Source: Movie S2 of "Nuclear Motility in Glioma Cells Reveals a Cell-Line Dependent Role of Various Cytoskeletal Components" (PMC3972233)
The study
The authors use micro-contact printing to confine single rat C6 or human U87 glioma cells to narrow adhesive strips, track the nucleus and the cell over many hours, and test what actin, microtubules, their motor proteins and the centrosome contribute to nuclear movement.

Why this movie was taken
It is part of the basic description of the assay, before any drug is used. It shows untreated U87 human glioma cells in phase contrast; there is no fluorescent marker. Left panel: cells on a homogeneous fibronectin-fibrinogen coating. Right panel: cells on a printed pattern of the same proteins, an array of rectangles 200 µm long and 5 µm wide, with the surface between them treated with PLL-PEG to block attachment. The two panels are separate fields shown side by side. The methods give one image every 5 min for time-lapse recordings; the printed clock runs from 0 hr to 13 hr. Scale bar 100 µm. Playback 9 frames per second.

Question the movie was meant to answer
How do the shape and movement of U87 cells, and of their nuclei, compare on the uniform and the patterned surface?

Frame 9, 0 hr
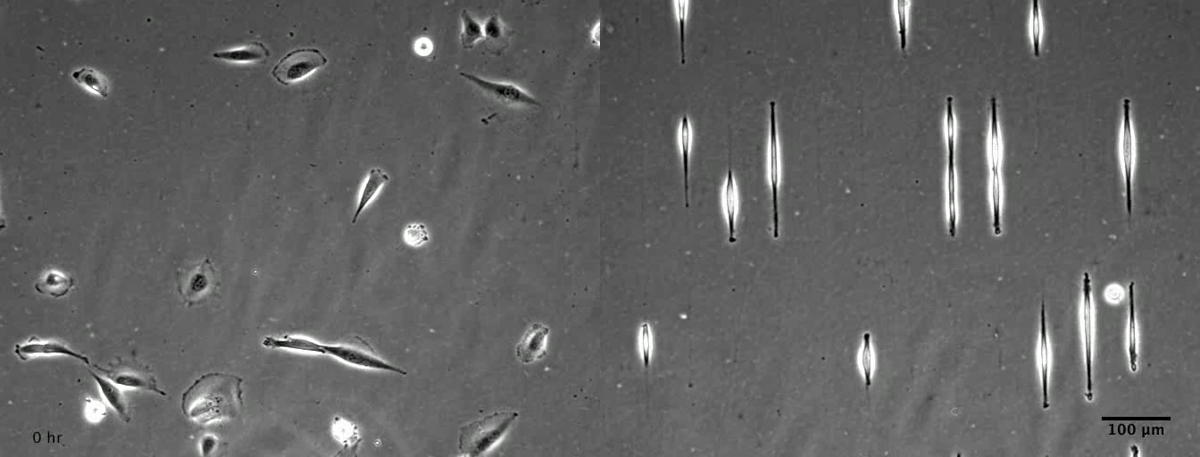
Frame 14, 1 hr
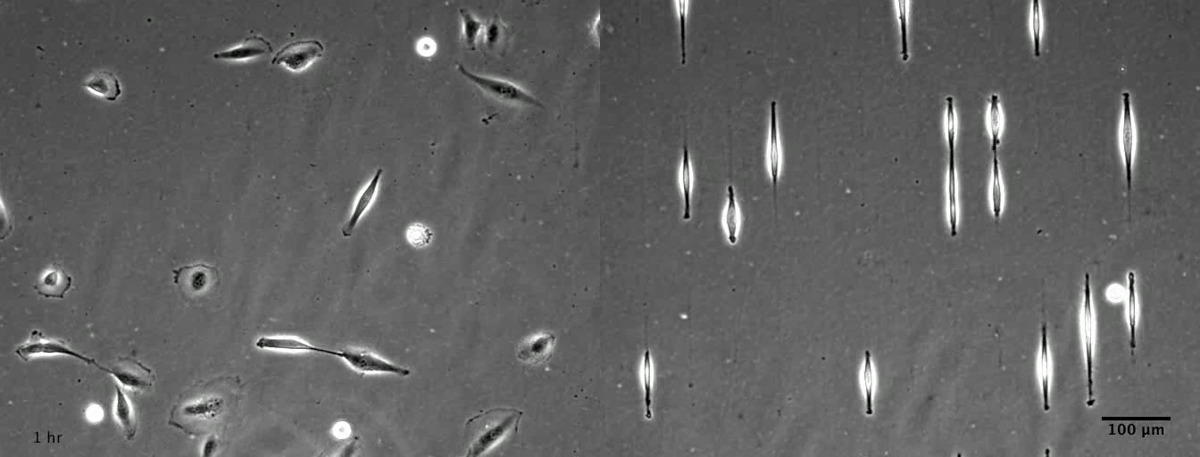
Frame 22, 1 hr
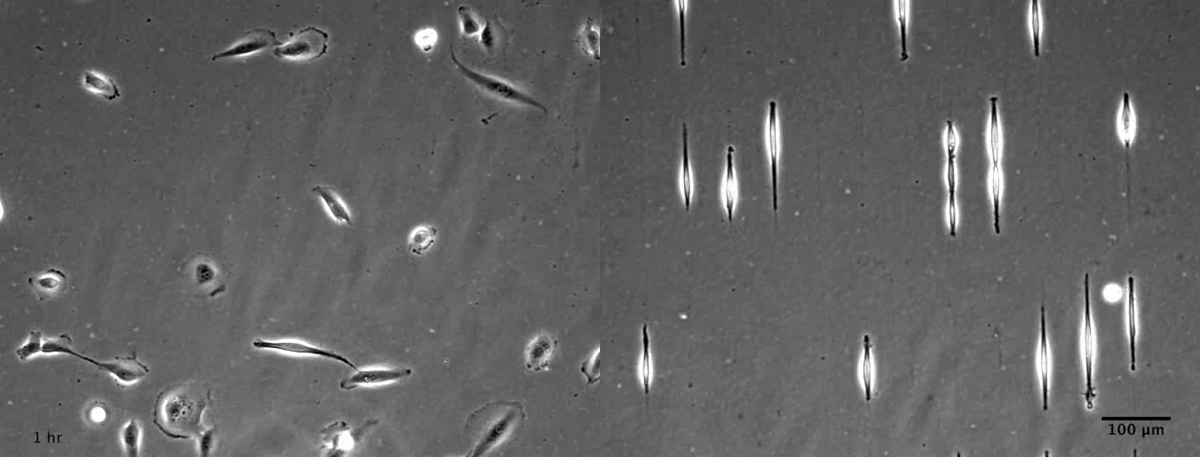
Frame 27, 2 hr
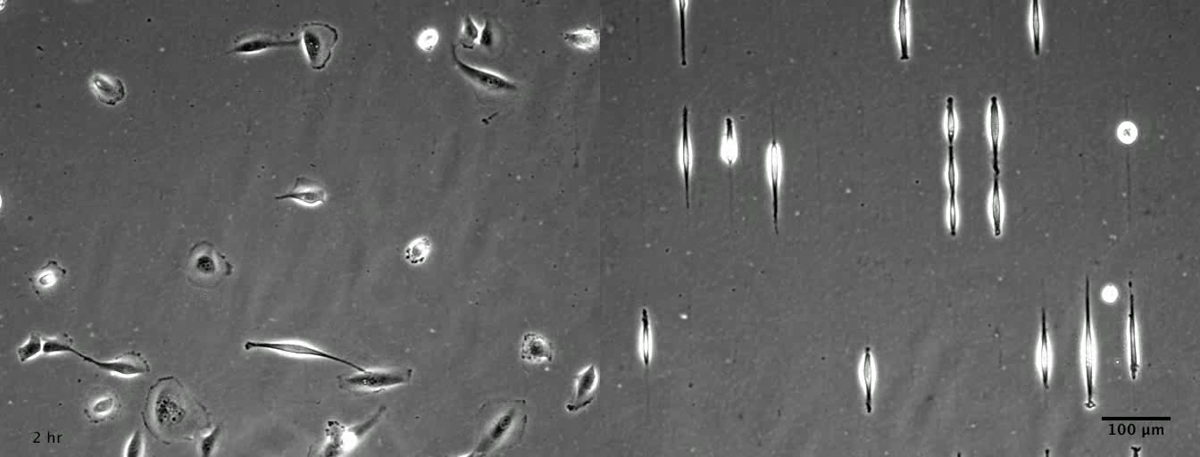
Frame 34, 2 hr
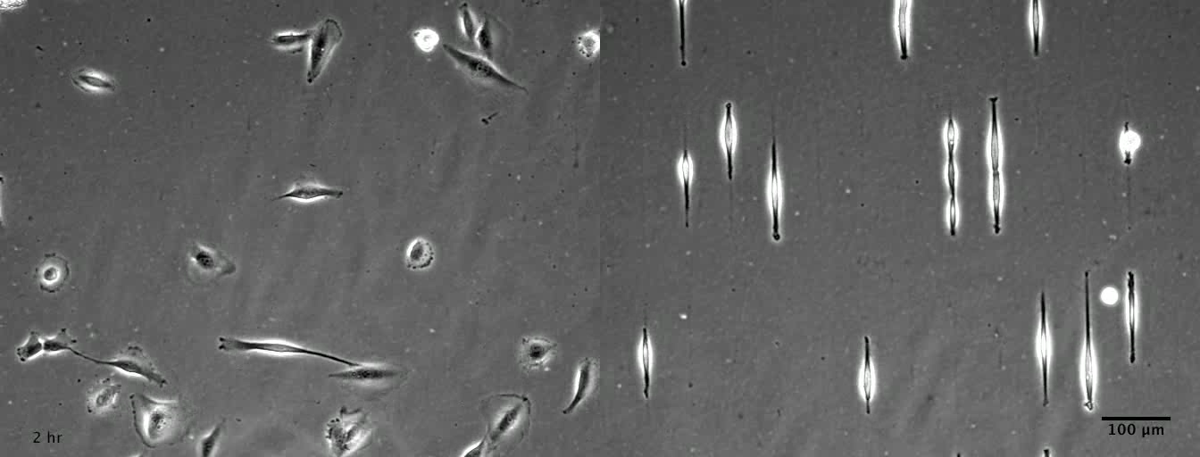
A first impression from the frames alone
Two non-touching strip cells oscillate in phase for about four to five hours. Seen: both bodies are near their upper turning point around frames 9, 27 and 55, and near their lower one around frames 19 and 42. At frame 65 both have moved down again. The notes record both turning in the same intervals but never ask about the shared phase. One full cycle (frames 19 to 42) is about 115 min at 5 min per frame. Other cells, such as the middle cell of the same trio, are not in this phase, so a field-wide stage or focus disturbance is unlikely. Inference: similar intrinsic periods may have coincided by chance, or cells may share a cue such as a starting event at plating, medium flow or a secreted signal. If real, it means the oscillator has a reproducible period and can be set or coupled. Only two cells and about two cycles support it.

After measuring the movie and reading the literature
Two cells' matching rhythm is probably coincidence
Two brain-tumour cells on separate strips reversed direction at the same six moments over five hours, but this held for only one of 28 cell pairs and then ended, and a similarly close match exists between cells more than two hours out of step, so coincidence is the best explanation.

U87 glioma cells held on 200 µm strips shuttle end to end. The first reader noticed two, on strips about 300 µm apart, that seemed to turn together. They did, but they are one pair of 28 in one movie. Reversals fall at frames 7, 19, 30, 41, 56, 67 in one cell and 7, 18, 30, 42, 56, 67 in the other, same direction each time. Velocity correlation over the first 70 frames is 0.90. Debris shifts by at most half a pixel along the strip, the bodies by 55-60 pixels, and the image patches differ, so this is real movement.

The test that would decide its meaning, phase differences over many fields with known plating times, cannot be run here. Within this field, neighbours argue against a shared continuing cue. The trio's middle cell, about 64 µm from one member of the pair, keeps its own slower rhythm; others run faster; three top-edge cells do not follow. After frame 70 one cell settles in mid-strip while the other carries on with shorter cycles. Neither a fixed period nor lasting coupling is shown.

Statistics depend on the null. The best pair in the first 70 frames gives p = 0.047 against time-shifted tracks; a sliding window gives 0.17. Simulated similar-period cells give 0.086 over all pairs, a broader period pool 0.0007. A useful control is a match that cannot be simultaneous: the lower cell and the trio's right cell agree over nine successive reversals, in opposite directions, once shifted by about 28 frames (140 min), with similar tightness. Against this, tight matches are commoner near zero lag (2 of 46) than elsewhere (10 of 901), though from few overlapping runs, and pooled early coincidences are borderline. Cycles near two hours are the paper's own normal range (2.4 +/- 1 h). I put chance at about 77%.

The main rival is a shared starting event. In U87 first turns are not clustered. In the C6 movie, seven of eight single cells first turn at frames 20-28 (p 0.0002-0.002, mixed directions, no drift). This is post hoc, one field, another cell line, cause untested. In Movie S4 one of two U87 neighbours kept steady phase with the central cell, expected about a quarter of the time for equal-period cells.

The paper shows cells singly; nine figures and Table S1 contain no between-cell comparison. The nearest opened work describes stochastic, variable shuttling on lanes. The observation stands; the inference of a settable or coupled oscillator does not.

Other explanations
(1) Common starting event (plating, warming, start of imaging) sets phase, then cells drift apart: about 15%. FOR: borderline early excess of coincidences that disappears; in C6 Movie S1, 7 of 8 analysed single cells first turn at frames 20-28 (p 0.0002-0.002 under stationary renewal across nine detection settings; the eighth has no turn before its usable trace ends at frame 50), no stage drift, mixed directions. AGAINST: in U87 first turns are 7, 13, 9, 7, 9, 16, 34, 15 and not clustered (p = 0.25-0.90); a shared start alone would not keep variable half-periods (11-15 frames) matched within 1 frame. Post hoc, one C6 field, another cell line; half-period pool n = 12.
(2) Secreted or mechanical coupling: about 4%. AGAINST: UM, about 64 µm from UL, is not locked while LL about 300 µm away is; LL carries on when UL stops. FOR: the S4 neighbour pair, weakly.
(3) Continuing field-wide cue such as flow or temperature: about 3%. AGAINST: UM and LM, in the same area, ignore it; top-edge cells do not follow.
(4) Stage, focus, codec or duplicated image: <1%.

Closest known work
Nearest opened: PMC7153896 Zhou 2020 (opened, large parts): MDA-MB-231 cells shuttle quasi-periodically on short fibronectin lanes, with stochastic repolarisation and variable periods. Same behaviour class; no between-cell phase in the passages read. What is left as new would be only a comparison of phase between cells, and here it rests on one pair. PMC3972233 (source, opened): same oscillation and period range, no comparison between cells. PMC11062138 (opened, keyword passages): 1D migration review, oscillations within a cell. PMC13738475 (opened, abstract only available): spheroids in collagen synchronise force oscillations up to about 2 mm without contact; compliant 3D matrix, multicellular, about 30 min. PMC10499792 and PMC12392504 (search abstracts only): synchronisation of cells in circular confinement; single-cell limit cycles. The earlier C6 paper (Szabo et al., reference 43) was not found or read.

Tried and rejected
Drift, focus, repeated frames, duplication: rejected; the focus proxy fluctuates frame to frame and is not informative by itself. Global cue by pooled reversals: borderline early, absent late. UR as an antiphase member: shared period, but turns differ by up to 6 frames and it is 125-135 degrees out; rejected. Top-edge cells as further followers: no (visible-area proxy only). S4 neighbour lock: suggestive, not significant under an equal-period null; visible only in a corner, and it rounds up and appears to divide mid-movie. First-turn clustering: absent in U87, present in C6. Two-cell strips D1-D3 excluded because their centroid is meaningless. The tracker does resolve visible oscillations (kymographs).

